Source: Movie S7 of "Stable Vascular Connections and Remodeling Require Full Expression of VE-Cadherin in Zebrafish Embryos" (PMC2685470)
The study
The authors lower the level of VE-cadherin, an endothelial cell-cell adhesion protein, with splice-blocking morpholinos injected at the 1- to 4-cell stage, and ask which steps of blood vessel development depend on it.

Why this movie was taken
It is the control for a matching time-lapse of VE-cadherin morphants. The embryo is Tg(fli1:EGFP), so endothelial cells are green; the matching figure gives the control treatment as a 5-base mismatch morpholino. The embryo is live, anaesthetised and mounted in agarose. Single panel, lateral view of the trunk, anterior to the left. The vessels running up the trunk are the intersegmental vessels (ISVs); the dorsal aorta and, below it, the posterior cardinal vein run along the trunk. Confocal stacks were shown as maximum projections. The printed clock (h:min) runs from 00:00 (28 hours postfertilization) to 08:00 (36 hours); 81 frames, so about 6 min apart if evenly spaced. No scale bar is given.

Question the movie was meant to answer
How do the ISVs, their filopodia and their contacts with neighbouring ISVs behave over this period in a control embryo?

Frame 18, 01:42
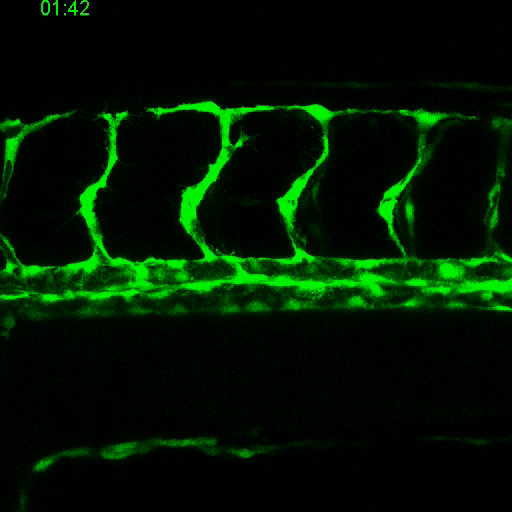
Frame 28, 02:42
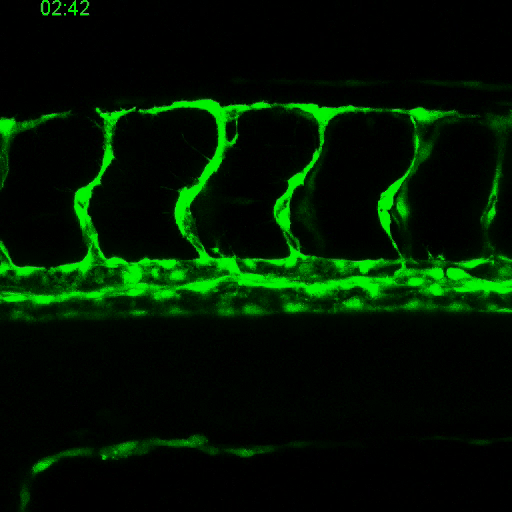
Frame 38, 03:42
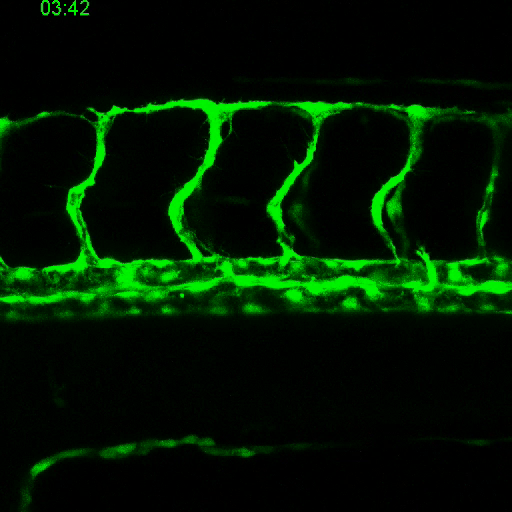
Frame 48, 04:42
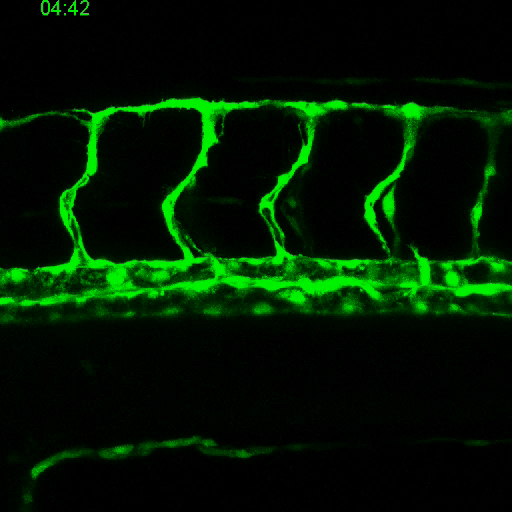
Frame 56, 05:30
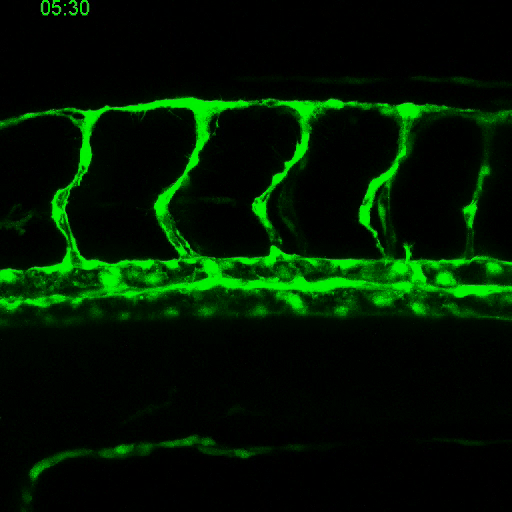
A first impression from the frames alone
A vessel appears to form a contact with itself and later dismantles it. Seen: a process from a side protrusion reaches the DLAV, thickens into a loop by about frames 23-28, then thins and becomes beaded, leaves a small ring near frame 56, and is absorbed by about frame 69. Over the same hours the links between neighbouring vessels thicken. Inference: contact alone does not ensure reinforcement. Cells may sort contacts by whether they join two different cells, by tension, or by the supply of cell body. Comparing self and neighbour contacts within one embryo is more informative than filopodial loss in general.

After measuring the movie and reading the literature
A vessel's side loop forms, then is removed
In one control zebrafish embryo, a side twig on one growing trunk vessel appears to reconnect to the top of the same vessel for over three hours, then lets go at the top and is pulled back, while two nearby links between vessels thicken.

The tests that would decide the interpretation cannot be run here: z-sections, a junction marker, and labelling to tell one cell from two. What can be checked is whether one process on one control vessel closed a loop and lost it. It did, in projection.

As trunk sprouts meet their neighbours they extend fine processes, most of them short-lived. ISV 2 carries a posterior knob from the first frame. Strands rise from it toward the corner where the ISV meets the DLAV from frame 7, earlier than reported. Between frames 19 and 52 they enclose a dark hole in 33 of 34 frames at a rim strength above 20. The weakest point of the rim peaks at a median of 65 at frames 24-28 and falls to 28 by 45-52, while the hole shrinks from about 150 to 47 pixels. The strand becomes beaded, its upper part fades, and by frames 61-63 it is a free process rooted in the ISV, absorbed by frame 69.

At frames 24-28 the loop was comparable with two neighbour links (65 against 76 and 37). Later both links were stronger (150 and 213) and the loop was gone. But link 2-3 was nearly flat while the loop weakened and strengthened mostly after it opened, so the two changes were not matched in time for that link.

Several measurements speak against a rule specific to self-contacts. Holes in a doubled limb of ISV 1 persisted at every sampled frame from 49 to 77. A process on ISV 3 was absorbed by frame 54, with sustained closure never shown. On ISV 5 probable overlap of left and right vessels gives an apparent hole at frames 5-33, a warning about projections. In the morphant movie, 2 of 3 large loops lasted to the end and 1 was lost after about as long as the control loop, so no dependence on VE-cadherin follows.

The simplest account is that a thin process off the route of the future vessel was withdrawn as filopodial activity ended. The cause is untested, and so is physical contact at the top.

The paper prints the structure: Figure 7A has arrows on it at 1:00 and 3:00, to illustrate declining filopodial activity; its text does not describe a loop being dismantled. Lenard 2015 already describes release of redundant endothelial connections at one end and reabsorption. What remains is the time course of one thin loop: a clear, small example of known behaviour.

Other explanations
1) Projection overlap without touching, about 20%. For: the ISV 5 hole above; the web is dim and broad. Against: this strand grows from, and retracts into, ISV 2 itself and ends stably at the corner.
2) Cells sort self from neighbour contacts, about 10%. For: at frames 24-28 loop and links have comparable weakest points (65 vs 76 and 37) and later diverge. Against: n = 1; cell identity unknown; link 2-3 did not strengthen while the loop weakened; holes in the doubled limb of ISV 1 persist at every sampled frame from 49 to 77, so redundant holes are not removed promptly.
3) Tension or supply of cell body decides. Fits, untested.
4) General end of filopodial activity. For: an anterior process on ISV 3 (frames 38-52) is also absorbed by frame 54; authors report such decline. Explains timing without contact sorting.
5) Flow-driven pruning. Unlikely: no lumen is visible in the strand.

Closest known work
Nearest: PMC4401649 (opened, passages), Lenard 2015: redundant zebrafish vessel segments are pruned, the last connection is released at one end and the cell rejoins the opposing branch; self-contact and self-fusion described. Same: one-ended release and reabsorption. Differs: multicellular, often lumenised, later; self-contact is around a lumen.
PMC4401640 (opened), Franco 2015: regression as anastomosis in reverse, with process retraction in ISVs; perfused vessels.
PMC8977097 (opened), Svep1: regression of formed neighbour connections in mutants; loops within arterial ISVs at 48 hpf (0.8% svep1, 3.6% flt1, 18.5% double morphants). It cites Nesmith 2017 on retraction of nascent connections; that paper was not found.
PMC8380458 (opened): filopodial contact then junctional ring between neighbours.
Left as new: only the time course of one thin, apparently non-lumenised loop on a control ISV.

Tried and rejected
Claim that loops persist in the morphant: withdrawn. The hole census and tiles show 2 of 3 large loops lasting to frame 81, but a third, near (208,155), seen about frames 9-45, is lost, with a lifetime like the control loop's. At frame 1 the DLAV body also looks separate from the ISV stump, so these are not clean self-loops.
Fixed-threshold hole counting missed many closed frames; replaced by the barrier measure, which reads open at frames 1-6 and 67-72.
Second control self-loop: ISV 3 process is faint at its top; a 10 px hole appears at frame 49 only, so sustained closure is not shown. A small hole at the tip of ISV 1 (frames 1-9, again 21) is too small and intermittent to call. Searches on self-avoidance and redundant contacts gave nothing closer.

